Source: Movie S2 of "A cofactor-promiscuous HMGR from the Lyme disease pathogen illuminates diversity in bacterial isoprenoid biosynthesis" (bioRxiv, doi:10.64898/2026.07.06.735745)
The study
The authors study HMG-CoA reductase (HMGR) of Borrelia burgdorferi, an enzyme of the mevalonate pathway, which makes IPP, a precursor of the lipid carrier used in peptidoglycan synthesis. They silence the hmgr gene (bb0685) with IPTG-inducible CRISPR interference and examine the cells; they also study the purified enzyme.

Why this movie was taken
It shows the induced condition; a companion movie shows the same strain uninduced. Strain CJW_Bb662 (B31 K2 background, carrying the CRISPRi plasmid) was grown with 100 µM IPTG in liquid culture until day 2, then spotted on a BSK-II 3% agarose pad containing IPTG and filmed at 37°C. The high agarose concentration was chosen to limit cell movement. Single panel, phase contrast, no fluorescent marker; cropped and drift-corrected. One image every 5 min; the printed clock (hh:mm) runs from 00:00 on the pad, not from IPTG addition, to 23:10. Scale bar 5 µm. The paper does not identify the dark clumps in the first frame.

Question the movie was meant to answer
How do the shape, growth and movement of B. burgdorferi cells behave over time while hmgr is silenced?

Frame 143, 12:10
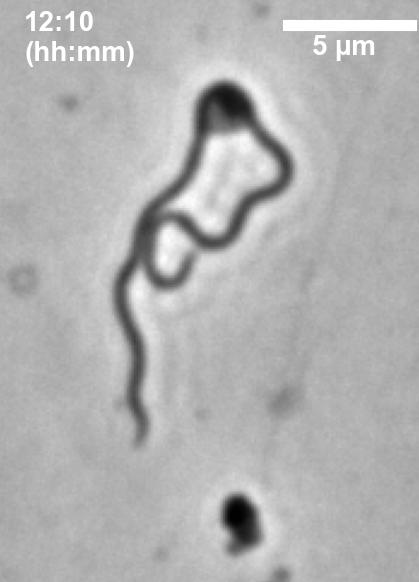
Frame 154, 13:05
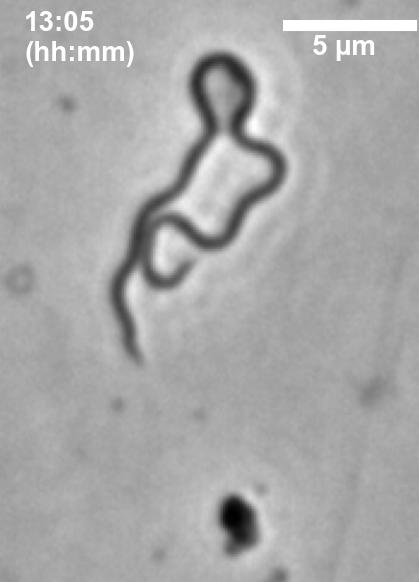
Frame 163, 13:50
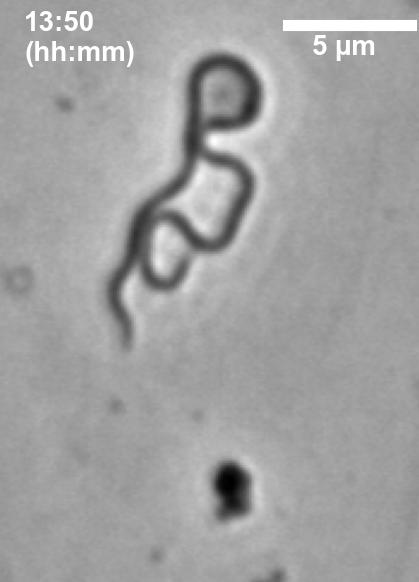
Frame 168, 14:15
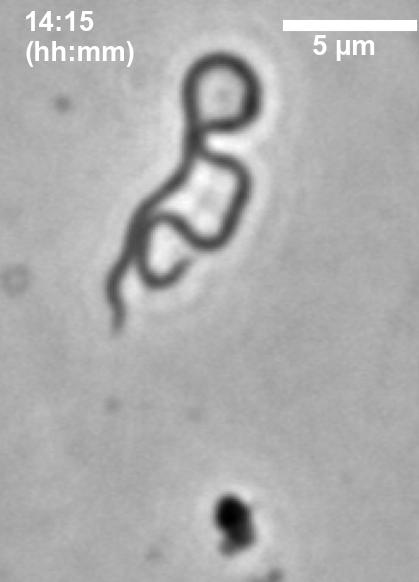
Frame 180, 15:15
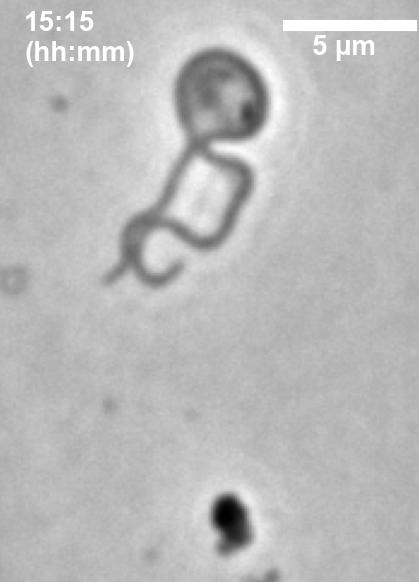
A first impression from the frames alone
Midcell loop reels in the partner arm, like a fibre coiling inside a droplet. Seen: the dome becomes a loop by 12:40-13:05. Until 14:55 the partner's outer pole retreats step by step along its own track (about 3 µm, then 0.6, 0.6 and more than 2 µm in the notes) while the loop grows and rounds into a ring of near-normal body width. Established: round bodies of this species hold folded cell body inside outer membrane, and an elastic fibre can be wound into a droplet or vesicle when surface tension beats bending stiffness. Inference: slack outer membrane at midcell may act as a windlass that coils an otherwise intact cell cylinder. The shape defect would then be driven by excess or detached outer membrane and a soft wall, rather than by a classic wall bulge. Flagellar thrust from the pole or elastic recoil could also feed the loop.

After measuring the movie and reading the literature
Lyme spirochete arm feeds a growing midcell loop
In the one hmgr-silenced Lyme bacterium filmed, one arm slid back along its own track in three sudden steps while a loop at the cell's fold grew by about the same length; what drives this, and what the film bridging the loop is made of, was not tested.

What is missing comes first. One induced cell was filmed, once, without a membrane label. Nothing here can tie the event to hmgr silencing, name the film, or measure a force, and the one mechanical test available gave a mixed answer.

What is seen, in 1 of 1 induced cell: a folded spirochete has a dark wedge at its fold. From 12:05 the wedge becomes a dome, a keyhole and then a ring. Between 12:05 and 13:20 the left arm loses 4.2 µm, the loop gains 4.1 µm, the right arm hardly changes and the total stays near 30 µm. Most of it moves in three jumps, each within one 5-minute interval. The pole slides along its own curved track while pad specks stay still, and a measurement independent of where the neck is drawn gives the same loss and the same three jumps. The ring wall is as wide as the arms, so this is body, not a swollen wall.

After 13:20 the budget fails. Both arms shorten, together by about 5 µm, but the ring gains only 1 µm. Once the arm appears to come back out. At 15:00 the ring collapses into a filled ball and the cell loses contrast. The claim that the arm feeds the loop until 14:55 holds only for its first half.

What drives it is untested. Pulling should straighten the arm; pushing should buckle it. The arm did straighten, but before the transfer, and it bowed slightly again during the second and third jumps. On the other side, when the right pole of this cell retreated at about 02:30, that arm buckled far more strongly than the left arm ever did. Pulling by a film remains my first choice, at about 45%; a push from the pole into a yielding dome stands at 30%.

The film need not be slack outer membrane. The fold is bare until 00:20. At 00:25 a dark beaded clump appears there, and hours later dark material spreads between the arms with a straight edge, like a wetting drop. Debris, medium aggregate or the cell's own bleb cannot be told apart.

The uninduced movie (1 cell lineage) shows small open loops but no filmed dome or reeling. The paper mentions blebbing and reduced mobility; its stills show a coil, a keyhole loop and a midcell ball without comment. Folding of the cylinder in an expanded envelope is known from electron microscopy and an animated model. What is left as new is a live, stepwise length budget in one cell. Deciding tests: separate membrane and cytoplasm labels, a flagella-less knockdown, and many induced cells with and without clumps.

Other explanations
1) Push from the left pole by motility, with the bight held in the film as it loops (30%): for, the same cell's right pole retreated and buckled its arm at nearly constant total length with no dome; jerky, reversible steps; slight re-bowing during steps 2-3. Against, no buckling of the left arm outside the film as large as in that earlier episode. A dome that gives way could absorb the push, so this is not excluded.
2) Elastic recoil, wall softening or real shortening (17%; likely the main part of stage 2): for, total falls about 4 µm before the collapse at 15:00. Against, stage 1 is length-conserving and wall width is steady. A hidden second turn has no support from wall width, but phase contrast saturates.
3) Classic wall bulge (5%): against, wall stays about 0.5-0.7 µm until 15:00; a filled ball appears only after collapse.
4) Drift, focus or tracing artefact (3% for stage 1): autofocus at each time point, but static specks, overlays and the fixed-row measure keep all three steps.

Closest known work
Nearest, opened: PMC4339653: B. burgdorferi blebs and round bodies; outer envelope expands and the protoplasmic cylinder folds inside it, shown by TEM stages and a hand-set animation. Same: body folded in an expanded membrane with a bleb intermediate, cylinder not tightly anchored to the envelope. Left as new: a live single-cell length budget (arm loss equals loop gain in stage 1) and its stepwise timing; and a clump as possible source of the film.
PMC5387694 (opened): coiled ends and folded round bodies, cryo-fluorescence/cryo-SEM; static.
PMC3280991 (opened): round bodies of rpoS mutants, reversible; no winding in the passages returned.
PMC13475500 (opened): theory of a closed elastic filament loop in a vesicle; no bacteria.
PMC13308056 (abstract only): capillary bundling of microtubules. PMC3865164 (abstract only): blebs before death in B. burgdorferi. Fibre-in-droplet spooling papers were searched for and not found; that analogy rests on general knowledge.

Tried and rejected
Arm straightening as proof of tension: weakened. With a moving neck it looked steady (0.46→0.30→0.18 µm, a check, then back to 0.26-0.29 in 154-165); in a fixed window it fell before transfer and rose during steps 2-3. Ring-interior brightness as film gauge: rejected, rho 0.91 with image brightness. Frame-to-frame coupling in 157-174: levels r -0.90 but differences Spearman -0.35, p 0.17; not used as proof. R trace in frames 154-155 wrong or unstable (19.3, 14.4 µm), discarded. Early R length at frame 44 in a check truncated by its waypoints (10.6 µm), discarded. Hidden second turn: no support. Apex summed darkness: noisy. Total length 33.3→30.1 µm between frames 1 and 16, as the clump appears: noted, unexplained, tips may have left focus.

